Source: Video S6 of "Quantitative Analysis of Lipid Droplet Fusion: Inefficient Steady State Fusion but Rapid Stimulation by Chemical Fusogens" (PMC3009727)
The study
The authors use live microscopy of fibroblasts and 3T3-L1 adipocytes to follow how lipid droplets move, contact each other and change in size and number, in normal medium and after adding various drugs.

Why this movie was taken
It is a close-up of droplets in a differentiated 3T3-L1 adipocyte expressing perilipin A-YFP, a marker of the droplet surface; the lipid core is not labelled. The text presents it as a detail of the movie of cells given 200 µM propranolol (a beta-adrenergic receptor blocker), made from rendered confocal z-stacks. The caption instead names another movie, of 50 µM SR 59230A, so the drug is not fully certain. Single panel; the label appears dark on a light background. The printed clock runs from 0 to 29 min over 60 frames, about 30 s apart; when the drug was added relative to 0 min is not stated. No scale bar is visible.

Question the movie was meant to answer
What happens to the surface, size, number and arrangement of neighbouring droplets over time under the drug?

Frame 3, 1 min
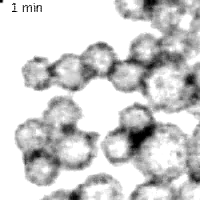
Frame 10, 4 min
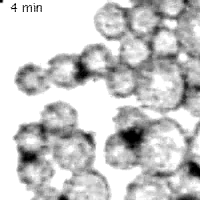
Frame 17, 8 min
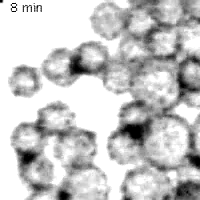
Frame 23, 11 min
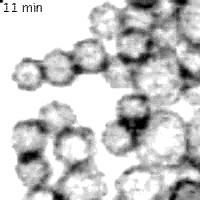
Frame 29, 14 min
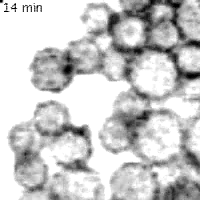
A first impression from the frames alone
The perilipin-rich patch takes the shape of the gap between droplets, like a liquid meniscus, and stays dense through changes of partner. Seen: from about 18 min the patch is a dense triangle with concave sides fitted to the three droplet surfaces. It becomes a crescent around the small droplet at frame 49, a compact core with a tail at frame 50, and a concave triangle again by frames 54-58. It survives the loss of one partner and the fusion of another. Dark corners around the small droplet at the upper right in frames 53-60 look similar. Inference: a round microdroplet would not fill cusps in this way. Deformable perilipin-rich material wetting the junction fits better, such as a protein condensate, folded surplus monolayer, trapped ER-like membrane or a packed group of microdroplets. A capillary bridge of this kind would also explain why the small droplet is pulled along at 24 min. Caveat: rendering could make several small bright objects look like one mass.

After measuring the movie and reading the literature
Coat-protein mass fills a gap between fat droplets
In one drug-treated fat cell, a dense mass of a fat-droplet coat protein sits in the gap between three droplets and often matches that gap's shape as the droplets change, but the movie cannot tell a flowing, sticky material from squeezed membrane or packed tiny droplets.

What cannot be tested comes first. Fluidity, wetting and pulling need photobleaching, raw z-stacks, a lipid-core dye or electron microscopy, and none is available. The evidence is one junction in one cell.

This cell, matched to the 200 µM propranolol movie S5, carries a dense perilipin mass where three droplets meet. Its shape claim holds best late: in frames 38-60 the outline is more concave than three touching discs in 23 of 23 frames, strongly so (solidity below 0.80) in 17 of 23. In 11 sampled frames it intruded less into neighbours than an equal-area disc in 10, and at most 3% of its own rotations fitted as well in 8. The circles were drawn by hand; with jittered circles the median result held in 6 of 11, but its 90th percentile in only 1. When one small droplet is lost and the lower large droplet suddenly enlarges, the mass stays at the rebuilt junction.

Two parts fail. The mass is strongly concave in 0 of 5 frames in 33-37 and 7 of 24 in frames 2-25. It also almost vanishes in frames 26-32 and returns. Another junction, distant regions and an isolated droplet dim too, so I infer focus or rendering, not dispersal.

Ordinary overlap of coats is unlikely: nearby contacts are unsaturated and nearby open gaps white, and a shell model lights the contacts, not the gap. A rendering effect alone is also less likely, because the paper's Fig S2A shows antibody-stained perilipin in concave wedges between droplets of a nocodazole-only cell. That panel argues against a need for YFP, propranolol or drug-induced fusion, with the caveat of methanol fixation. It also shows tiny perilipin rings in some gaps, which supports packed microdroplets, as does an S7 mass that rounds into a bead.

I favour perilipin-rich coat or monolayer moulded by neighbours (about 40%), with microdroplets close behind (33%). The liquid-bridge reading is not excluded but nothing measured requires it; the droplet's jump at 24 min coincides with fusions.

The paper reports dense patches and proposes flaps of membrane but, in what I read, does not discuss gap-filling shape or partner change. Opened papers on CIDEA, perilipin 1 domains and FSP27 describe different arrangements. What is left as new is one live sequence of a gap-shaped perilipin mass that outlasts its partners: a modest new case of a known kind.

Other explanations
1. Packed microdroplets or a small, strongly coated droplet in the gap (about 33%). For: small perilipin rings in some gaps in Fig S2A; the S7 mass becomes a bead with a pale centre by frames 80-88. Against: strongly concave outline in 17 of 23 late frames. Needed test, not possible here: core dye or electron microscopy.
2. Fluid, wetting condensate with a capillary pull (about 13%). For: gap fit and movement with the junction. No mixing, contact-angle or force test is possible; the jump at 24 min coincides with fusions.
3. Mass above or below the droplets, cut to shape by rendering (about 10%). For: rendered, clipped view; compact in 33-37; fades cell-wide. Against: re-fits new neighbours at frames 49-60; similar wedges in the Fig S2A section. Needed test: raw z-stack, not available.
4. Overlap or blur of normal coats (about 4%). My shell model gives 2.0-2.2 times rim at contacts and 1.2-1.8 at the gap centre; data at least 4.4. The unknown display stretch weakens that ratio; white gaps and unsaturated contacts argue against it separately.

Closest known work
Nearest: PMC3009727 itself (opened). Same: dense lasting perilipin patches, and a fixed image with gap-shaped perilipin (Fig S2A). Left as new: one live sequence in which one mass stays in a junction, re-fitting it, through changes of partner.
PMC4755750 (opened by passages): CIDEA, another protein, at two-droplet contacts.
PMC5678101 (opened by passages): micrometre perilipin 1 domains on one droplet surface, not between droplets.
PMC3237475 (opened by passages): FSP27 clusters droplets and was seen reaching from one to another; not perilipin or a filled gap.
CIDE condensates at contacts are recalled only; two searches did not return such a paper.

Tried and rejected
Integrated signal as mass conservation: rejected, clipped display and cell-wide fading. Biological dispersal at 12-16 min: unsafe for the same reason. Automatic circle fits: unstable; hand-placed circles used, with jitter test, not blind. Coat-overlap model: insufficient. Drug-specific or purely rendered effect: weakened by Fig S2A. My first draft said S8 had no gap fill; a zoom shows some among packed droplets. Capillary pull: untestable at 30 s sampling. Concave outlines are not general: other dark areas in frames 38-60 had median solidity 0.85 (68 measurements, repeated frames). Upper-right corners in 53-60 were not measured.

